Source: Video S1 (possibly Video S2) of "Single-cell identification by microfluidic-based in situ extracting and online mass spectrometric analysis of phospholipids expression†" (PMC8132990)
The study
The authors built a microfluidic probe of PDMS, a transparent silicone, mounted on a movable XYZ stage. It is pressed onto a culture dish to enclose one adherent human cell in a small compartment; methanol can then be flowed through to carry its lipids to a mass spectrometer. Cells used include U87, HUVEC, Caco-2 and MCF-7.

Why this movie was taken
To document the handling of one cell with the probe under the microscope. The images are greyscale transmitted light, with no fluorescent marker mentioned, in a single panel. The cell line is not stated for the movie. Whether methanol is flowing in this file is unsure. The red clock runs from 00:00:00 to 00:01:28, probably hours:minutes:seconds (about 88 s). No scale bar is visible in the frames supplied.

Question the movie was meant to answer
What happens to the target cell and its surroundings while the probe is used on it?

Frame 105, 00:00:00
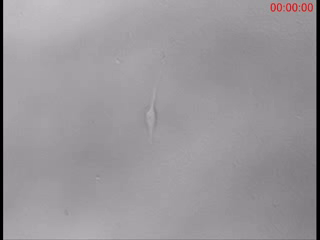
A single adherent human cell sits alone on the dish, attached and stretched between its two ends. Its body swells in the middle, where the nucleus probably lies, and tapers into a short process at one end and a much longer, thinner one at the other, which fades toward a small granular spot that may be its anchored tip. Cells generally hold such a shape with integrin adhesions gripping the surface, contractile actin pulling against them and microtubules stiffening the processes, so the drawn-out form suggests that adhesion and cytoskeleton are intact. It does not prove that the cell is alive. The shape would suit a glioma cell such as U87, but cannot identify the line, and one frame cannot tell whether the long process is growing or is a tail left by migration.

The opening title calls this single-cell isolation, so the procedure should test the cell's grip on the dish rather than strip its lipids in place. The paper's companion movie is the one titled as extraction by methanol, a solvent that dissolves membranes and precipitates proteins. No neighbouring cell is visible, only scattered specks, probably debris, so whatever is collected here would come largely from this cell. No probe wall is in focus around it; the broad shading might be the probe still above the dish, or uneven illumination.

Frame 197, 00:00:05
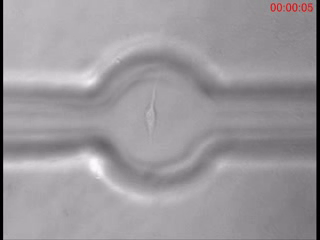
The cell holds its grip and shape while the probe comes down around it. The probe's walls emerge from blur mostly between 1 and 3 s, then sharpen slightly, leaving the cell in a rounded chamber with a channel on either side. The earlier shading was therefore probably the probe overhead.

The descending probe must push medium sideways, yet the cell body neither slides nor rounds up. Its adhesions evidently withstand that drag, and specks on the dish also stay put. Without blebbing, shrinkage or a change in texture, nothing suggests that methanol has reached the membranes, though five seconds is too short to exclude a slower stress response, such as calcium entry through stretch-sensitive channels.

The far end of the long process now disappears beneath the chamber's upper wall. It may be pinched there or merely hidden; the visible part has not recoiled. A tight seal against the dish cannot be judged from this view.

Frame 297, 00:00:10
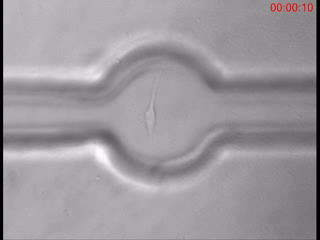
The cell stays anchored and stretched while the probe is shifted around it in steps. Between about 5 and 6 s the chamber slides roughly half the width of the cell body one way along the channel axis, at about 7 to 8 s it slides back and somewhat further, and at about 10 s it moves toward the end of the long process. The cell body and specks on the dish keep their places while the walls pass them, so it is the probe that moves. This is probably an alignment step to bring the whole cell inside the chamber, and such free sliding suggests the probe is not yet pressed firmly against the dish.

As the upper wall moves away, more of the long process comes into view, still straight and continuous with the body. The hidden stretch was therefore probably obscured rather than crushed, since a process pinned by the wall should have been dragged or buckled. Its farthest tip still cannot be followed.

The body shows no rounding, swelling or blebbing. Its adhesions appear to tolerate the shear from this movement, and there is still no sign of solvent damage.

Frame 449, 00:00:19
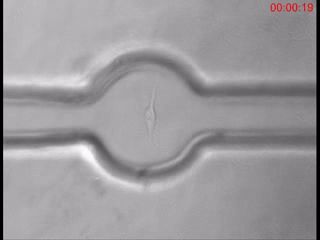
The cell keeps its grip and stretched shape as the probe, nearly still until about 16 s, shifts along the channel axis and then probably settles closer to the dish. In one quick slide, finished by about 17 s and almost as long as the cell body is wide, the chamber moves to bring the cell nearer its middle. It then rests, and at about 19 s its walls narrow into sharper edges. Because the cell and dish specks stay in place and roughly in focus, lowering of the probe explains this sharpening better than refocusing, although a complete seal still cannot be seen.

Lowering should squeeze medium out through the channels, yet the body is not swept along and neither process recoils. Cell-substrate adhesions are therefore still carrying the load. A small rounded structure is slightly clearer in the body, perhaps the nucleus or a vesicle, and the long process looks fainter. Both changes could come from altered light through the probe, so they are weak evidence of a cellular response. With the cell's shape unchanged and no new fluid seen entering the channels, this looks like enclosure alone.

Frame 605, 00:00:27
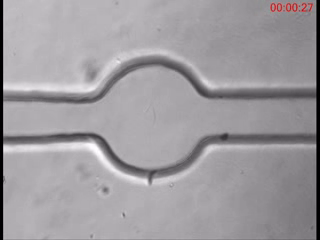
The cell remains anchored as the probe is nudged back and forth along the channel axis, then probably comes down to the dish. The chamber slides a little one way just after 19 s, returns slightly further at about 21 to 22 s and moves on a touch at 26 s, each time by no more than about half the width of the cell body. Specks newly visible outside the chamber travel with the walls and sharpen alongside them, so they probably cling to the probe's underside, unlike the dish specks described earlier.

The cell holds its spindle shape until about 26 s, then within roughly a second its body and long process fade to a thin curved edge and a faint branching line at the same site. Methanol could reduce contrast by dissolving membranes, but the walls and specks sharpen at the same moment. A focal change, from refocusing or from the dish bending under the probe, is therefore likelier: an unstained adherent cell is almost transparent and loses contrast near exact focus.

The cell shows no rounding, blebbing or drift before fading, which argues against detachment. Whether its membranes are still intact cannot be judged here.

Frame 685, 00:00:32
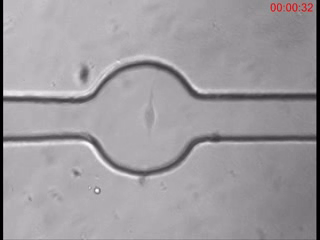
The cell is still whole and anchored: within about two seconds its spindle body, both processes and the small rounded structure inside it all return. Dissolved membranes and lost cytoplasm could not reassemble like this, so the fading at 27 s was optical, as suspected, and not lipid extraction.

Between 29 and 31 s the long process runs straight to the chamber's far wall, without beading, kinking or recoil, so it is probably still under tension between attached ends. Its tip may lie under or beyond that wall, leaving part of the cell outside the compartment. By about 29 s the walls and the outside specks have slid together along the channel axis by roughly half the width of the cell body, while the cell kept its place. The probe was therefore still free to move over the dish, and the cell's grip held through it.

By 32 s the body looks darker and more uniform and the distal process fades. Methanol-induced protein precipitation could darken a cell, but the walls and outside specks change simultaneously, making another focal change likelier.

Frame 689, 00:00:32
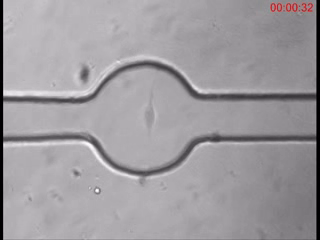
The cell does not visibly change over this interval, which lasts less than a second by the movie's clock. Its spindle body stays anchored in the chamber, both processes keep their length and direction, and the walls and nearby specks hold still too, so the probe has paused.

The body's darker, more uniform look neither deepens nor spreads. That steadiness alone says little about solvent, because in the companion movie of extraction by methanol the cell also keeps its shape and contrast for a long time. What argues against methanol is that no fluid boundary or darkening enters the channels, whereas fluid entry there changes the look of the channel and its walls strongly. The earlier reading of a focal change therefore stands, although slow replacement by a similar clear fluid would not show.

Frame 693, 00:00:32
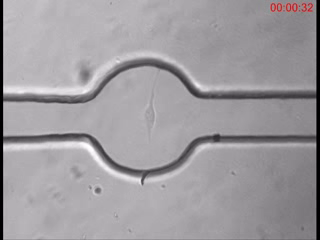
The cell remains whole and attached, and its dark, uniform look proves reversible. After holding steady at first, within less than a second the body becomes pale and finely textured again, with a small internal structure visible, and the long process can be traced once more to the chamber's far wall. Proteins precipitated by methanol would not redisperse, nor would stripped membranes rebuild, so the earlier darkening was optical. The walls and the specks outside the chamber change in the same step, which fits a shift of focus.

The body has not moved or rounded up, and both processes keep their direction without beading or recoil. Adhesion and cytoskeletal tension therefore probably still hold the spindle in shape, and its outline gives no sign of membrane loss. The tip of the long process still cannot be seen, so part of the cell may lie beneath or beyond the wall. Nothing here shows extraction beginning, though morphology alone cannot establish that the cell is alive.

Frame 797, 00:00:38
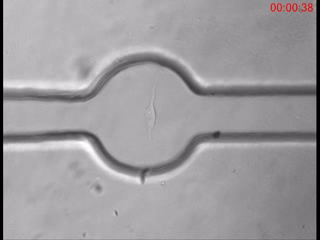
The cell stays whole and anchored while the focus, or the pressure on the probe, probably changes around it. At about 33 s its body fades to little more than one curved edge, then over the next few seconds the outline and fine internal texture partly return. Membranes stripped by methanol would not recover, so this is again optical. By 38 s the body is paler than at the start, but the walls broaden and show a second edge as some outside specks blur and others sharpen, so the pallor does not indicate lipid loss.

The long process remains straight and can be followed faintly toward the far wall, without beading or recoil, which suggests that its adhesions still hold it under tension. From about 37 s the walls and the specks clinging to the probe shift slightly together toward the end of the long process, while the cell keeps its place on the dish. The probe is therefore still being nudged over the dish and is not firmly seated, and the cell is not dragged along with it. Nothing shows extraction beginning.

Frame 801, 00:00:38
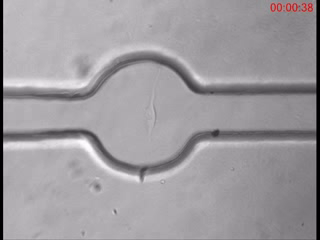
The cell does not visibly respond over this interval of less than a second. Its body keeps its curved edge and fine texture, and both processes stay extended, so the spindle is probably still held by its adhesions and internal tension. The long process is slightly easier to follow toward the far wall and remains straight, with no beading or recoil. That again fits partial optical recovery better than membrane loss.

Walls and outside specks continue their small shift toward the end of the long process, but the cell does not follow. The probe is thus still sliding slightly over the dish, and whatever medium it drags is too little to move the body. The cell is not swept along either channel, so no flow strong enough to detach it is evident. Gentle flow of clear fluid would not show, and nothing yet indicates extraction.

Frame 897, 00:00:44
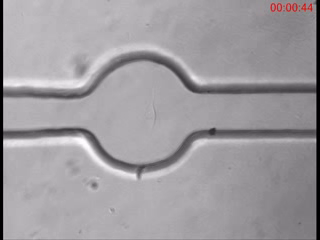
The cell stays in place on the dish while its contrast drops abruptly between 40 and 41 s, leaving one curved edge, faint texture in the body and only the nearest stretch of the long process. It recovers little by 44 s. Methanol could pale a cell by dissolving its membranes, but the chamber walls lose their second edge in the same step and specks outside fade or change appearance, so another shift of focus or probe pressure is likelier. Until contrast returns, membrane loss cannot be excluded.

In that same step, the walls and the outside specks shift slightly along the channel axis while the cell hardly moves, so the probe still seems free to slide, though a tilt in the optics could mimic so small a shift. The remaining edge keeps its curve and the visible process stays straight, so adhesions probably still hold the cell stretched. Nothing is seen leaving it along either channel, but dissolved lipid would be invisible here.

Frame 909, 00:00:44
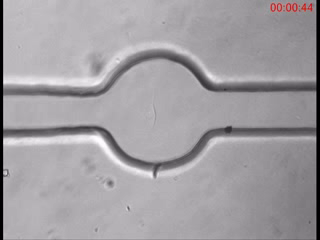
The cell stays anchored while the probe slides past it along the channel axis, quickly at first and then more slowly, all in under a second. The curved cell edge keeps its place and shape as the chamber walls and most outside specks move together, by about the width of the cell body, leaving the cell close to the chamber's middle. This is probably a deliberate centring step, and it means the probe was still free to slide over the dish.

Sliding walls should drag some medium across the cell, but the body neither shifts nor bends and the visible stretch of the long process stays in line, so adhesions probably still bear the load. Contrast remains low, with faint texture beside the edge. Extraction before the chamber is centred and sealed would make little sense, which favours an optical cause for the fading, though membrane integrity remains unproven.

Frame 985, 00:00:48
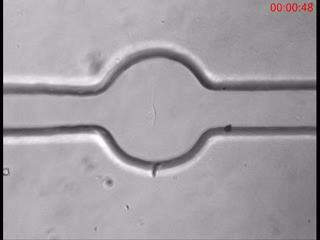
The cell stays anchored while the probe makes one last small adjustment around it and then stops. By 45 s the walls have slid slightly along the channel axis. By the later part of 46 s they have returned a little past where they began, also shifting slightly toward the end of the long process, and they then hold still. The outside specks travel with them, as expected if they cling to the probe. The cell's edge does not follow, so the probe was still free to slide and could not yet have been firmly sealed.

The edge keeps its length and curve, and the nearest stretch of the process remains in line, so adhesions probably still resist this small back-and-forth drag. Faint texture persists beside the edge without spreading or washing away. The low contrast has now lasted several seconds without progressing, which fits a held focus better than continuing lipid loss, but recovery would be needed to confirm an intact membrane.

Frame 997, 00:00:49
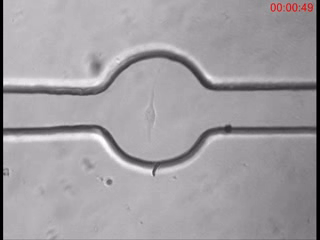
The cell is still whole, and its contrast comes back in well under a second: the spindle body, both tapering processes and a small granular structure inside it reappear around the one curved edge that had stayed visible. A cell that had lost its membranes to methanol could not rebuild them, so the low contrast since about 41 s was optical, which settles the doubt left open at 48 s. The chamber walls narrow in the same step and some outside specks fade while others sharpen, as expected from a change of focus.

Body and processes lie along the same line as before, without rounding, blebbing or recoil, so adhesions and internal tension probably came through the repeated sliding of the probe. The chamber stays put, with the cell near its middle. The visible long process now fades out short of the far wall, so more of the cell may be enclosed, though its true tip remains too faint to place. Nothing indicates that extraction has begun.

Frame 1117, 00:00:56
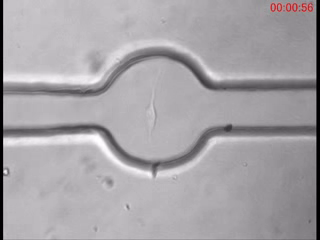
The cell stays whole and anchored, and comes into clearer view within about a second. By roughly 50 to 51 s its outline, granular interior and both processes are more distinct, and they then hold steady to 56 s. The chamber walls broaden and show a second edge in the same step, so this is another shift of focus rather than a cellular response.

The long process can now be followed almost to the far wall, so its apparent end at 49 s was a loss of contrast, and the suggestion that more of the cell was enclosed no longer stands. The tip may still lie at or under the wall.

The probe also rests, leaving the cell about five seconds of undisturbed enclosure. In the companion movie of extraction by methanol, fluid entry sends a clear boundary along the channel and darkens it, while the cell keeps its outline. The unchanged channel here is therefore better evidence against methanol than the cell's unchanged texture. Adhesions probably still hold the spindle taut. Neither a firm seal nor gentle flow can be judged here.

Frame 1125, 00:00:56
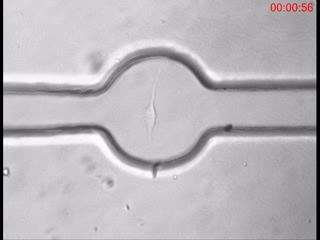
The cell does not visibly respond over this interval of less than a second. Its spindle body, granular interior and both processes keep their outline and position, and the long process still runs straight almost to the far wall, so adhesions and internal tension probably continue to hold it stretched. The probe rests as well, with no clear slide of its walls past the cell.

The whole field brightens, inside the chamber and outside it alike. Methanol entering the channel could alter the cell's contrast through its different refractive index, but it should act first within the channel and chamber, and no advancing front is seen there. The walls also keep their second edge, so a change in lamp or camera exposure is likelier than solvent arrival or a shift of focus. The cell's slightly paler look is therefore no evidence of lipid loss, although gentle flow of clear fluid would still go unseen.

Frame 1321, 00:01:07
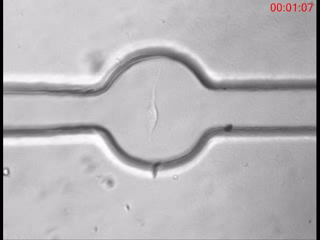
The cell now responds for the first time: its body bows sideways along the channel axis, toward the channel with the dark particle on its wall, while both ends stay in place. The movement starts gently at about 63 s and builds steadily, so that by 67 s the body's leading flank has advanced by roughly a seventh of the body's width, and body and adjoining process form a shallow curve. The trailing flank loses contrast, and its faint rim lags behind. The body is therefore probably being stretched and thinned away from a flank that still sticks to the dish. The walls and outside specks hold their position and sharpness, so neither probe movement nor refocusing explains this.

Flow starting through the channel is the likeliest cause. Drag would push hardest on the raised body, and weakening of its adhesions would let it bow between ends that still grip the dish. In a procedure titled as isolation the fluid is probably medium, perhaps with an agent that loosens adhesions, and no boundary or darkening like that in the methanol movie enters the channel. Neither the fluid nor its flow can be seen directly, and tilting or active contraction could also alter the flank. The outline remains broadly continuous, so nothing shows lipid extraction.

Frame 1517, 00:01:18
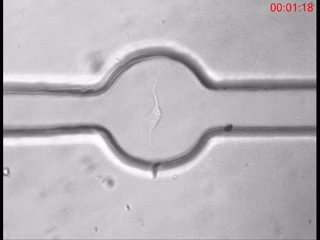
The cell keeps yielding to a sideways load, but in steps rather than smoothly. Its body eases a little further along the channel axis, toward the channel with the dark particle, pauses from about 68 to 71 s, jumps at about 72 to 74 s and then barely moves until 78 s, by which time it has shifted by about a third of its own width. Both visible ends hold throughout. The jump sharpens the shallow curve into a bend, and the long process now angles into the displaced body. Contraction between fixed ends should straighten the cell, so drag from flow remains the better explanation. Pure viscoelastic stretching should look smoother, so the jump suggests that a patch of adhesions under the body and the near part of the process let go together, leaving the remaining ones to carry the load.

Faint strands now extend from the trailing flank, opposite to the displacement. They are probably retraction fibres or membrane tethers still stuck to the dish, which could hold the body during the pause that follows. The trailing outline and granular texture are clear again, so the loss of contrast at 67 s was not progressive dehydration.

Walls and outside specks stay still. The outline remains continuous, no material visibly washes away and the channel shows no incoming fluid boundary, so nothing indicates lipid extraction.

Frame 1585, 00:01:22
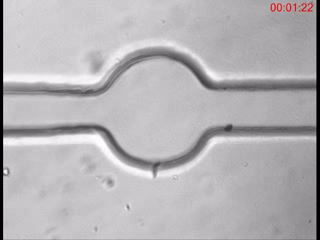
The cell loses its hold and is swept from the chamber. Its body hardly moves until about 79.5 s, then swings sharply toward the channel with the dark particle while both visible ends still hold. The trailing strands are mostly lost at this point, and the body draws out into parallel curved lines, probably a blur of fast motion. From the start of the swing to the body's disappearance takes only about a second, and the body and the short process go between one sampled moment and the next, less than a fifth of a second apart. A faint trace of the long process near the far wall lingers for perhaps a third of a second, either because that end tore free last or because of image compression. Walls and outside specks stay sharp and still, so unlike the earlier fadings this is not a focal change.

Stepwise yielding followed by abrupt loss suits cooperative adhesion failure: each bond that breaks shifts load onto the rest. Cells under shear are described as either peeling from one edge or shedding bonds evenly until the rest fail together (PMC6857480), and the trailing flank that freed first here looks more like peeling. In the companion movie of extraction by methanol the cell instead stays on the dish to the end, so dissolution in place would not explain this clean surface. The cell's passage along the channel was not captured.

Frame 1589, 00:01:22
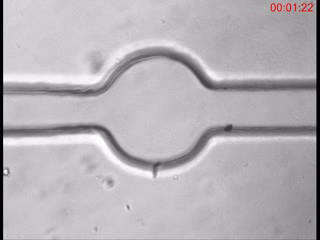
The cell does not return during this interval of less than a second, and the dish inside the chamber stays bare, with no body, process, retraction fibre or granular residue at its former site. The walls and outside specks remain sharp and still, so the cell is not simply hidden by a shift of focus, and this supports the reading that it was physically removed.

No fragment drifts back into the chamber or along the visible channels, so whatever detached has probably left the field or is too faint to see. Cells torn from a surface often leave behind small patches of membrane, integrins and matrix, but these would be too thin to show in transmitted light. The empty chamber fits the isolation that the movie's title announces, but cannot tell whether the cell left intact or was torn as it came away.

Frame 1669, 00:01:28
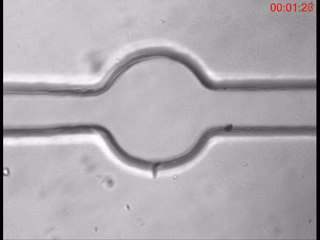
The cell does not return, and the dish inside the chamber stays bare for the rest of the movie, another four seconds or so. The probe walls and outside specks remain sharp and still, so this lasting absence supports physical removal over a passing optical fade. No stump of the long process shows beside the far wall, so that end probably let go or broke too, although a torn tip could still lie hidden beneath the wall.

The sequence as a whole, with stepwise bending, thin trailing strands and then sudden loss, looks like shear overcoming integrin adhesions. The companion movie makes a useful contrast: under methanol a cell of similar spindle form keeps its place and outline to the end, as a fixed remnant would. Here the whole visible cell is cleared instead, as the title's isolation requires. An enzyme could have weakened the adhesions first, but in other work cells released by enzymes round up through their own contractility (PMC10165398), and this cell stayed drawn out until it left. Flow is therefore probably the main cause, though an enzyme's help cannot be excluded and the cell's integrity cannot be followed after it left.

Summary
An adherent cell stays spread because integrin adhesions anchor it against cytoskeletal tension; the probe encloses it and can apply flow. The opening title calls this movie single-cell isolation. At 0 s the cell was a spindle with one short and one long process. The probe came down around it by 5 s and was slid back and forth in small steps until about 46 s, while the cell kept its place and shape. Its fadings at about 27, 33 and 41 s were optical: each time the body later reappeared, and the probe walls changed focus too. The cell was whole at 56 s.

From about 63 s its body bowed along the channel axis while both visible ends held. It paused near 70 s, jumped further at about 72 to 74 s, trailing thin strands, and then barely moved. Just before 80 s it swung sharply and within about a second was gone, and the dish stayed bare to the end. Walls and outside specks held still, so flow probably overcame its adhesions, although the flow itself was not visible.

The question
The movie answers this largely. The cell tolerated enclosure and repeated sliding of the probe (0 s versus 56 s), then bent in steps, stretched and was cleared from the chamber (about 63 to 81 s), leaving no visible remnant (last frame, whose clock reads 86 s). The surroundings changed little: after the final adjustment, walls and outside specks stayed in place while the cell was lost, and no neighbouring cell was seen.

The title makes this the isolation movie. The companion movie of extraction by methanol supports the difference: there a fluid boundary passes, the channel darkens and the cell stays on the dish to the end. This movie does not show which fluid flowed, whether an enzyme was used, whether the chamber was sealed, or whether the cell left alive and intact.

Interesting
First, the body yielded while both visible ends held, which could mean that adhesions are strongest at the cell's poles. I am fairly confident of the pattern, less so of the cause, because flow also pushes hardest on the tall body. Imaging paxillin-GFP with interference reflection or traction force microscopy under known shear would test this.

Second, the cell yielded in steps over about 17 s before letting go within about a second. This suggests patches of adhesion failing in turn and then cooperatively, rather than only smooth viscoelastic creep. Confidence is moderate, since flow may have changed unseen. Bead-tracked constant flow, with and without actin or myosin inhibitors or a mild enzyme, would separate these causes.

Third, thin strands appeared on the trailing flank and later vanished. They may be retraction fibres or membrane tethers, perhaps leaving membrane on the dish that would be missing from the isolated cell. Confidence is low. A membrane dye and integrin staining of the emptied site would show any residue.

